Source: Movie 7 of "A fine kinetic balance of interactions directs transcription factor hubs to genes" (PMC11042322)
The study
The authors use light-sheet imaging of living Drosophila embryos, single-molecule tracking and genomics to ask how local accumulations ("hubs") of the transcription factor Zelda form and reach genes, comparing wild-type Zelda with mutants.

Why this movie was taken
It is the long volumetric recording of the ZF5 mutant, for comparison with a matching wild-type movie. In ZF5, two zinc-binding cysteines of the fifth zinc finger are changed to serines, which abolishes recognition of Zelda's usual DNA motifs in vitro. Green is mNeonGreen fused to ZF5 at the endogenous locus; the embryo is from germline clones, without wild-type Zelda. It is a single panel: a lattice light-sheet volume (about 19 µm deep, planes 0.3 µm apart) in a bounding box, covering nuclear cycles 12–14. The clock runs from 0:00:00 to 1:20:22; distinct frames are about 11.5 s apart. Scale bar 5 µm.

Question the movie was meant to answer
How is ZF5 distributed within nuclei, and how does that distribution behave over time within and across these nuclear cycles?

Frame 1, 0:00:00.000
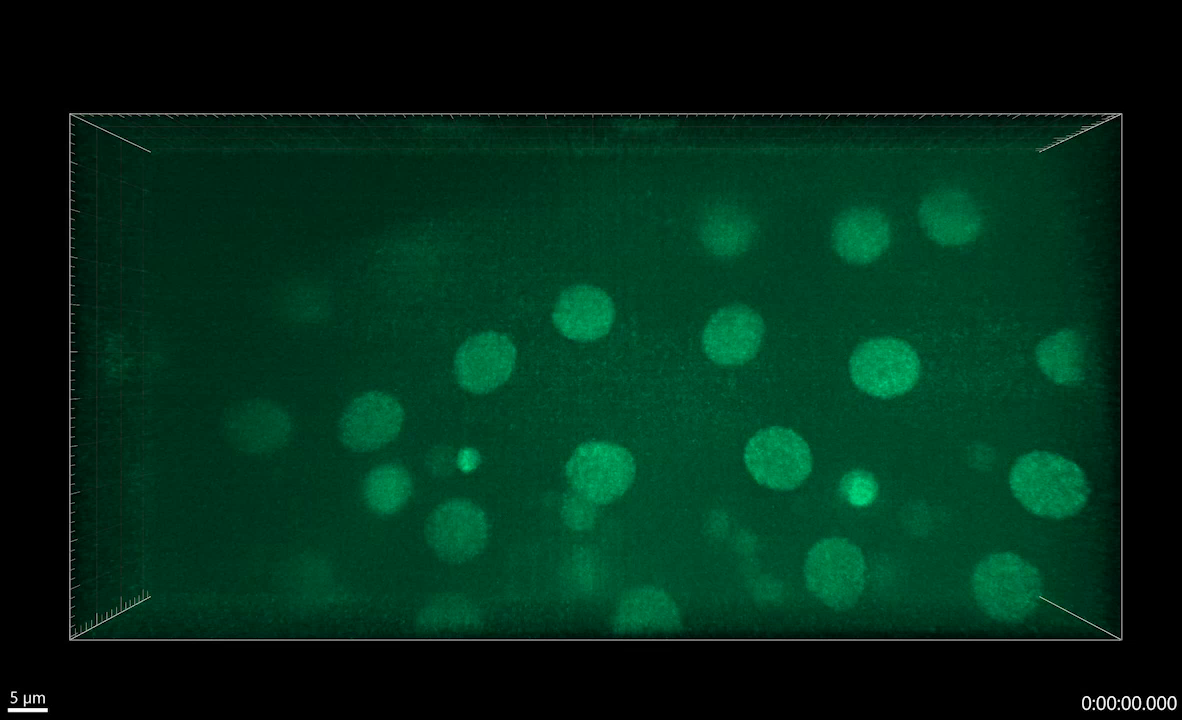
This is a syncytial blastoderm: the nuclei share one cytoplasm beneath the embryo surface and divide in near synchrony, with interphases that lengthen towards cycle 14 as the zygotic genome switches on. Wild-type Zelda, supplied by the mother, enters nuclei after each mitosis, binds its DNA motifs, helps open chromatin and concentrates in many small hubs. In ZF5, recognition of those motifs is broken, and with no wild-type Zelda present the movie asks how much nuclear enrichment and clustering survives without it.

The nuclei are in interphase. They are few, large and widely spaced, about 13 µm from the nearest neighbour, so this is probably still late cycle 11, just before the cycles the movie is meant to cover. Most are rounded, about 8 µm across and sharply set off from the cytoplasm, so ZF5 is still imported and retained. Within them ZF5 is spread broadly with a fine-grained texture and no prominent large foci. Weak, short-lived hubs could be missed in this volume view, and a lasting pattern cannot be judged from one frame.

Nuclear spacing is uneven, and two compact bodies, roughly 3 and 4.5 µm across, carry a denser ZF5 signal than their neighbours. They are probably abnormal or condensed nuclei, perhaps ones leaving the cortex.

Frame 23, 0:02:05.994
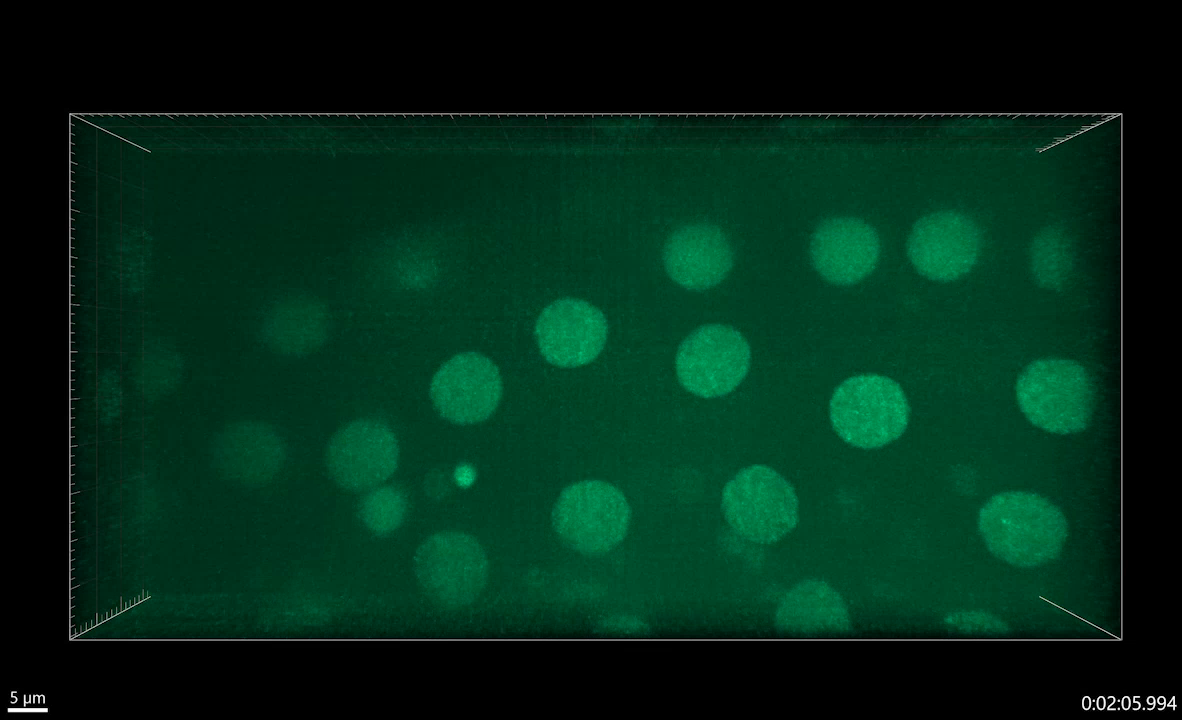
The nuclei are swelling through the later part of interphase, already large yet still taking up protein as their chromatin decondenses and replicates. One followed nucleus goes from an oval of about 8 by 9 µm to a nearly round 10 µm, and its neighbours enlarge too, by about 1.3 µm on average in two minutes. Their ZF5 concentration stays nearly level through this growth while the cytoplasm turns slightly darker, so total nuclear ZF5 must be rising through continued import. Nuclear entry and retention therefore do not require normal motif recognition.

Inside, ZF5 remains finely mottled. A few tiny bright puncta appear, but almost none can be followed as a lasting hub from frame to frame; the mottling could be weak clustering, chromatin texture or noise.

The larger compact body fades to almost nothing within about a minute while nearby nuclei stay bright, so it probably sank inward or lost its ZF5. The smaller one persists. The nuclei also shift together by roughly 3–6 µm, unequally across the field, suggesting cortical flow, though embryo movement could contribute.

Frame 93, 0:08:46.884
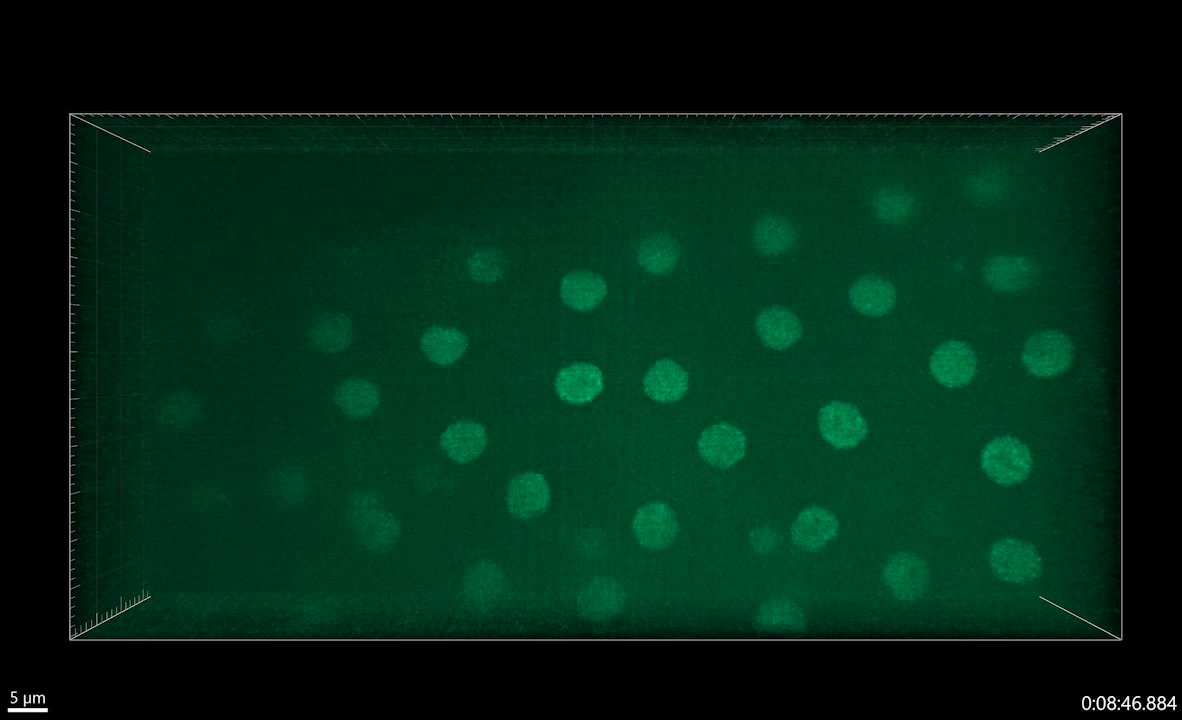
The nuclei have gone through a division, presumably from cycle 11 to 12, and ZF5 has been released and re-imported. They dim and blur by 0:03:15 while still large, merge with the cytoplasm by 0:04:12, and stay invisible for over two minutes, probably because the nuclear envelope became permeable. No chromosome-shaped signal appears; wild-type Zelda is also reported to leave mitotic chromosomes (PMC6281682), so this loss need not be a mutant effect.

Small, faint patches appear at 0:07:38, and a minute later more numerous, closely spaced nuclei about 6 µm across are sharply enriched. Rapid re-accumulation after division therefore survives loss of motif recognition. Their ZF5 is coarsely mottled, perhaps following still-compact chromatin; discrete hubs are not clear.

Two compact bodies kept ZF5 while their neighbours lost it, so they were out of step with this mitosis, supporting abnormal nuclei. The smaller one then fades.

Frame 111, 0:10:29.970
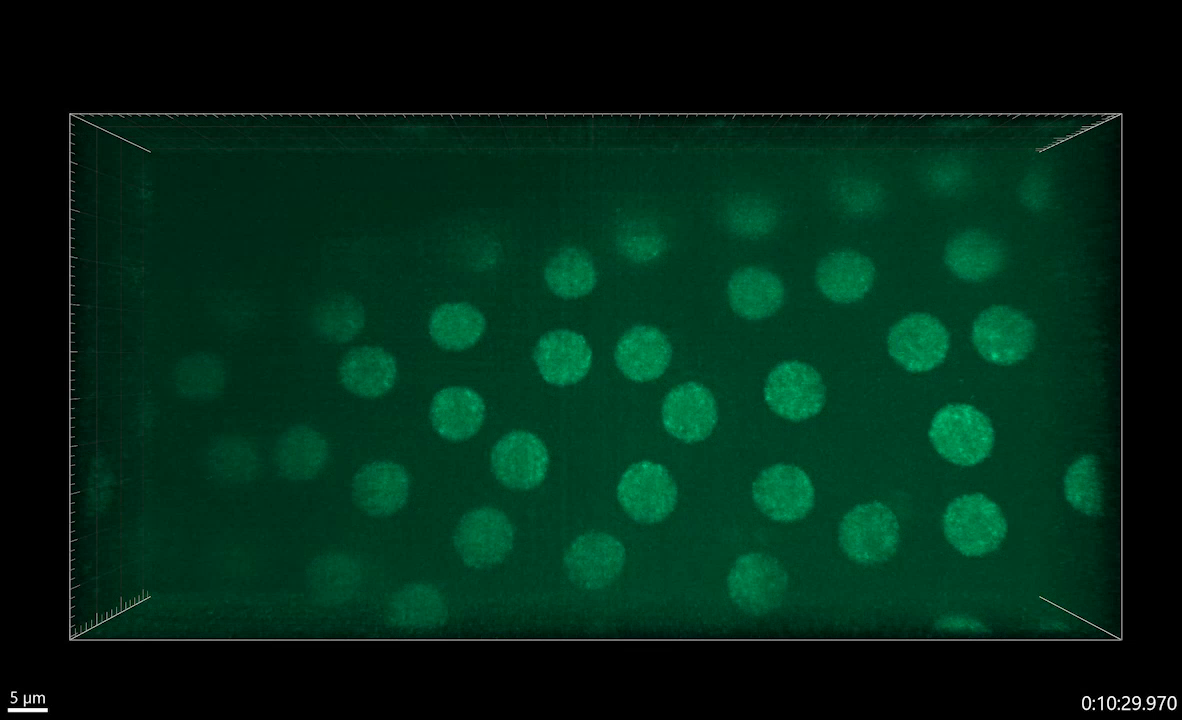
The daughter nuclei are expanding through early interphase while still importing ZF5. Those near the middle of the field grow steadily from about 6 to 8 µm across and become rounder. That roughly doubles their volume if they are near-spherical, yet their ZF5 signal stays as bright or brightens, so the total per nucleus must be rising. The cytoplasm darkens slightly, consistent with continued uptake.

Inside, the coarse mottling becomes finer, probably as chromatin decondenses. Small bright puncta stand out in several nuclei by the end. Many change position between frames, but in about half of the clearest nuclei a spot returns to the same place within the nucleus for a minute or more, longer than chance recurrence would give. ZF5 therefore keeps some local accumulations without normal motif recognition, although chromatin texture could still hold part of this pattern.

Nuclei from both ends of the field drift toward its middle, by up to about 7 µm, suggesting that the cortex is recoiling after division. One faint, small body beside a healthy nucleus fades from view by about 0:10:20, either sinking or losing its ZF5.

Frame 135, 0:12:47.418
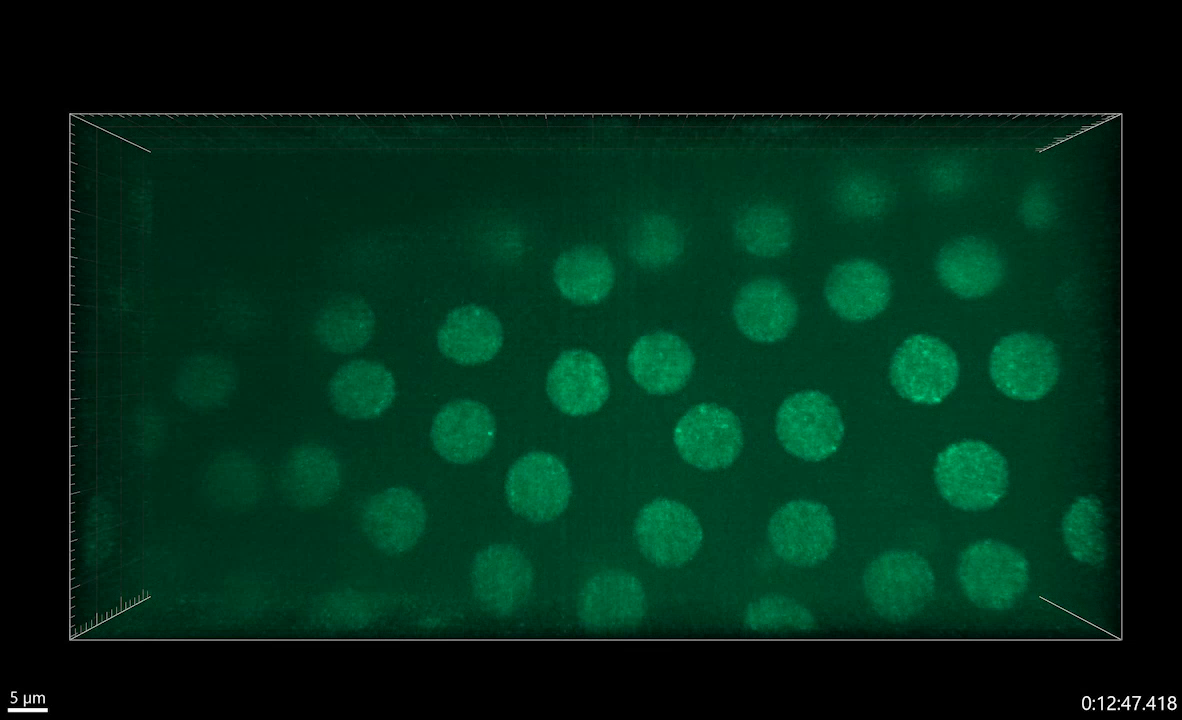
The cycle-12 nuclei are still expanding in interphase, but more slowly than just after division. Nuclei near the middle of the field grow from about 8 to 9 µm across over more than two minutes, while their ZF5 signal stays roughly as bright. If they are near-spherical, that keeps concentration steady in a larger volume, so import probably continues at about the pace of growth.

ZF5 remains broadly spread and finely mottled, but bright puncta now stand out more clearly in several nuclei, often near the rim. In one nucleus, spots recur along the same edge in nearly every image from about 0:11:38 to 0:12:47, and in about half of the clearest nuclei some site stays bright for a minute or more, up to about two minutes. That is longer than random spots would line up, so some clustering survives without normal motif recognition, whether as one slowly changing accumulation or as repeated refilling of a preferred site.

The nuclei also move apart: those on one side shift 5–6 µm, against about 2 µm on the other. The earlier gathering is partly reversing, probably through cortical flow.

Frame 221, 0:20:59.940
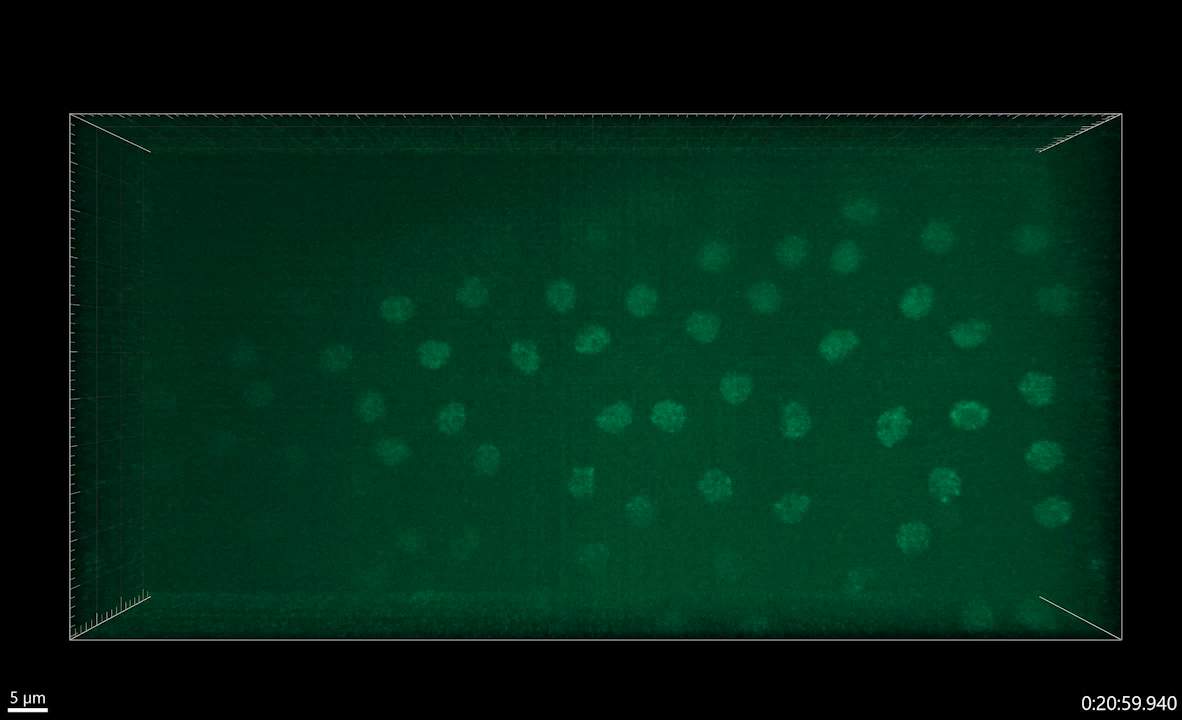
The nuclei have passed through another division, presumably from cycle 12 to 13, again releasing ZF5 and then taking it back up. Before it, they swell from about 9 to 10 µm. Rim puncta remain clear in one nucleus at 0:14:07 but are fewer by 0:15:39, when ZF5 looks smoother and slightly dimmer. The puncta therefore do not build up towards mitosis; they probably disperse as chromatin binding weakens or export begins.

By 0:16:47 the nuclei are faint blurs, and at 0:18:19 and 0:19:39 ZF5 is almost uniform in the cytoplasm, with no chromosome-shaped signal. The interphase just ended lasted about eight and a half minutes. A small body beside one nucleus still holds ZF5 at 0:18:19, so it too is out of step.

By 0:20:59 more numerous nuclei, only 4–5 µm across and irregular, are enriched again. Their ZF5 is coarse and patchy, in one nucleus brighter around the edge, probably reflecting still-compact chromatin that excludes or unevenly binds it. Post-mitotic recovery without motif recognition is thus repeatable.

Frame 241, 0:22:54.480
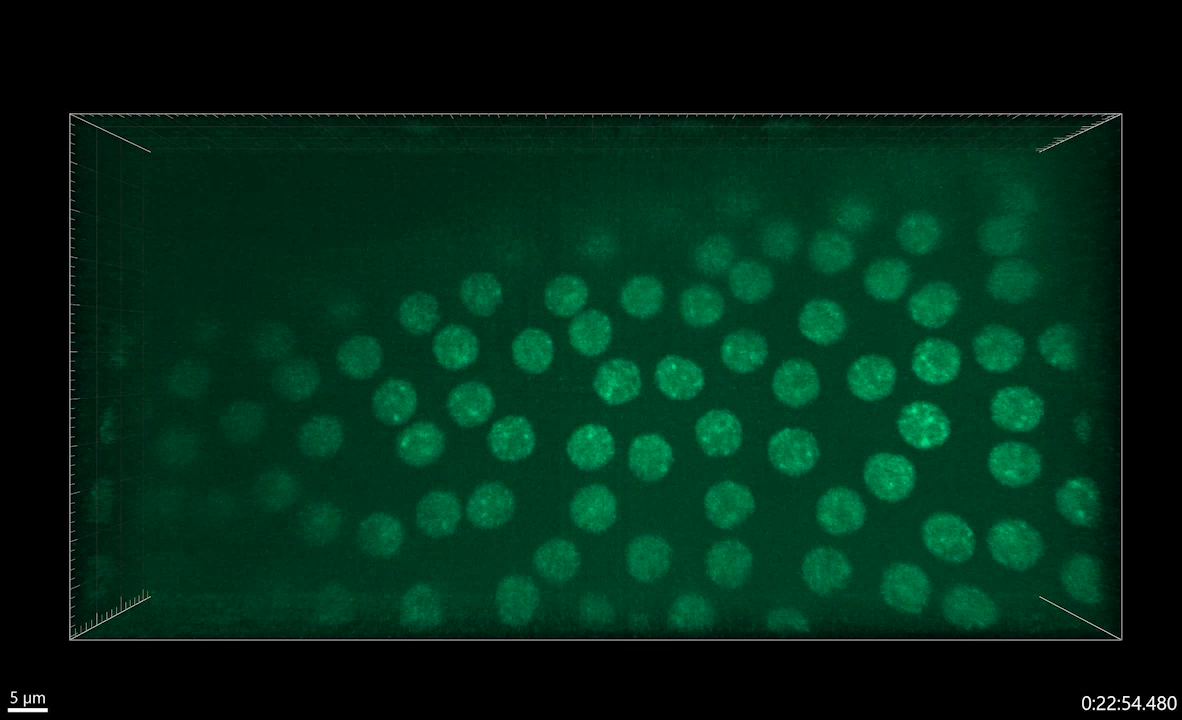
The nuclei are refilling and expanding in early interphase, presumably of cycle 13. They round up from about 4.5 to 6 µm across in two minutes, roughly 2.5 times the volume if near-spherical, while their ZF5 brightens and the cytoplasm darkens. Import therefore outpaces growth, again without normal motif recognition.

Inside, the coarse post-mitotic patches first smooth into a finer texture by about 0:21:57, probably as chromatin decondenses. Discrete bright puncta then emerge, and by 0:22:54 several stand out in many nuclei, more clearly than at a similar stage of cycle 12. Their appearance across many nuclei, and their return to the same place for over a minute in some, make noise alone an unlikely explanation and strengthen the case for real local accumulation. ZF5 may be held there by protein interactions or residual chromatin binding. Most ZF5 is still spread broadly.

Nuclei at opposite ends again drift inward, by about 3 µm at one and 7–8 µm at the other, repeating the cortical movement seen after the previous division.

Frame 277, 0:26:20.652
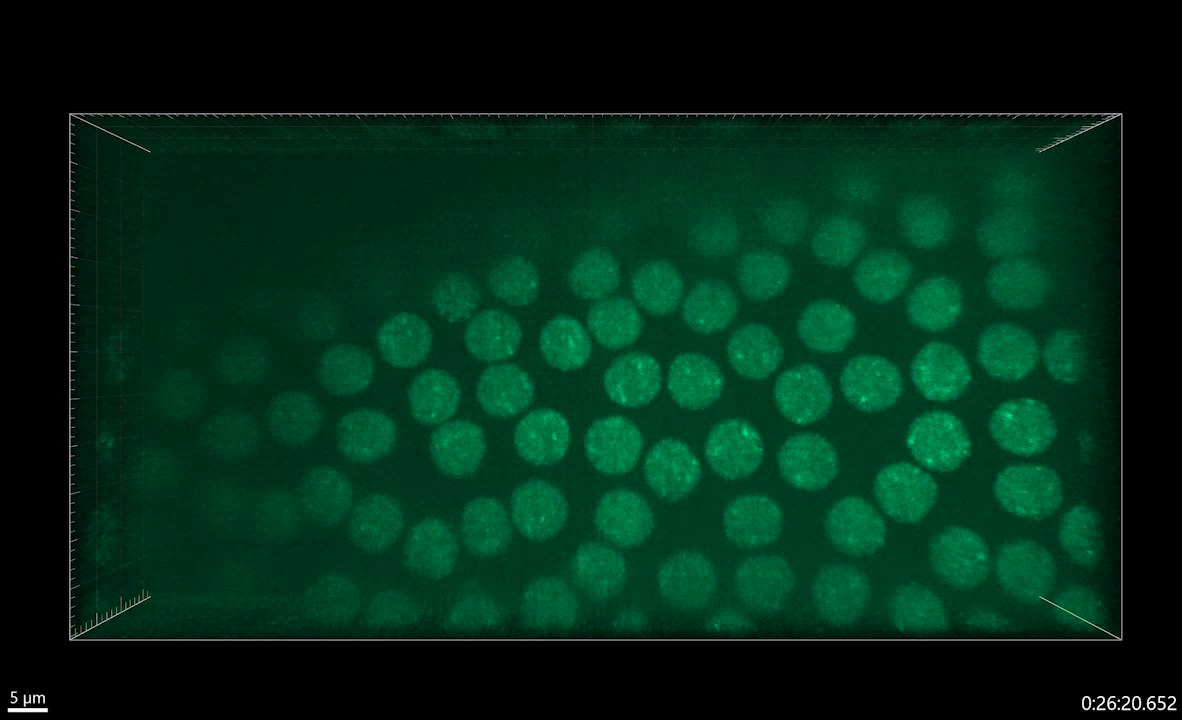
The cycle-13 nuclei keep expanding in early interphase while holding their ZF5. Nuclei near the middle of the field grow from about 6 to 7.5 µm across, roughly doubling in volume if near-spherical, with little loss of brightness. Total nuclear ZF5 has therefore probably kept rising, although import no longer clearly outpaces growth.

Inside, clustering is at its strongest so far. Puncta stay prominent from about 0:23:05 to 0:25:30, three to five minutes after the nuclei re-formed, and only then begin to ease into a smoother background. Most nuclei now have a spot that returns to the same place for a minute or more, often near the rim, and in several it recurs through the whole three and a half minutes; random spots would rarely line up for even one minute. ZF5 therefore keeps returning to, or staying at, preferred sites without normal motif recognition. Exchange of individual molecules at such a site cannot be seen.

The inward drift ends around 0:24:03. The sheet then slides about 3 µm along its length while its nuclei spread apart across it by roughly a tenth, again suggesting cortical relaxation after division.

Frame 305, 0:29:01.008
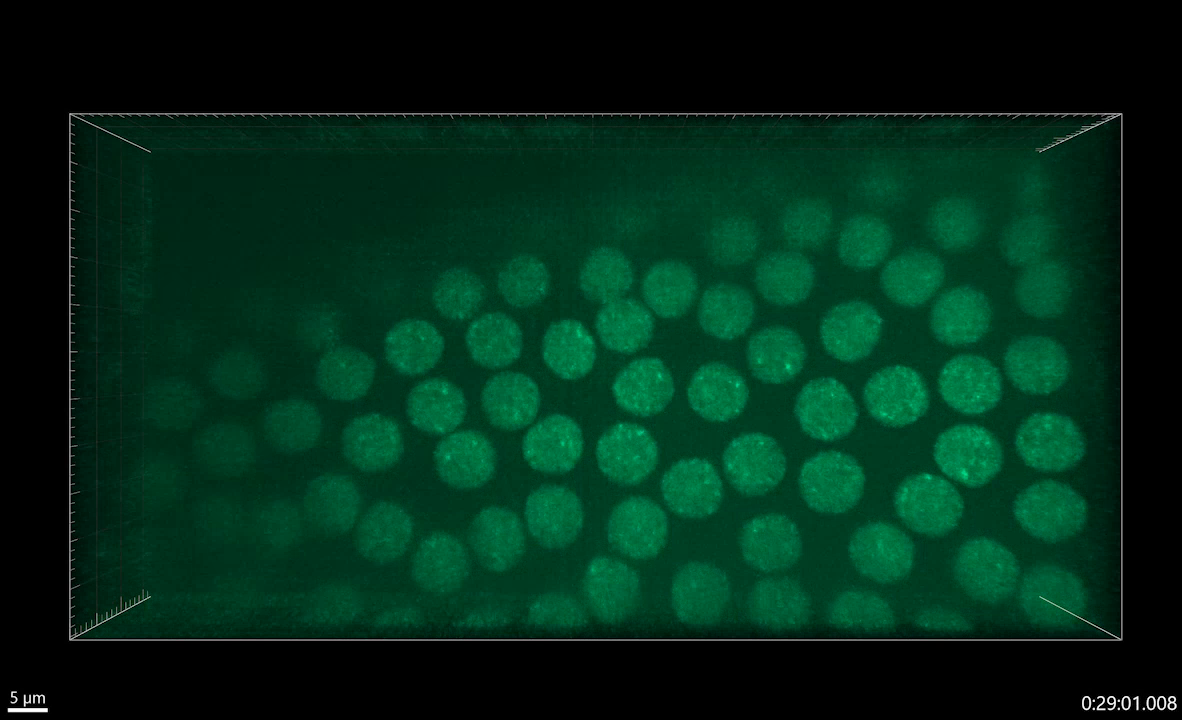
The cycle-13 nuclei are nearing a plateau: growth slows to about half a micrometre, from roughly 7.5 to 8 µm across, while ZF5 stays about as bright and the cytoplasm stays dark. Import therefore probably now just keeps pace with the modest volume increase.

Within the nuclei, ZF5 remains mostly spread through a fine mottled background, but most nuclei keep a site where a spot recurs for a minute or more. The clearest nucleus holds a compact bright spot near one edge in nearly every image of the interval, about two and a half minutes; a neighbour shows paired spots more than once. Local accumulation can thus be sustained for minutes without normal motif recognition, yet it does not build into larger bodies. In other work, one or two histone locus bodies per nucleus keep transcription machinery when Zelda is depleted (PMC10415302); the most stubborn ZF5 spots might be such sites, but that is a guess, as no other marker is shown.

Nuclei on one side move outward another 4 µm while those opposite shift little, so cortical relaxation continues.

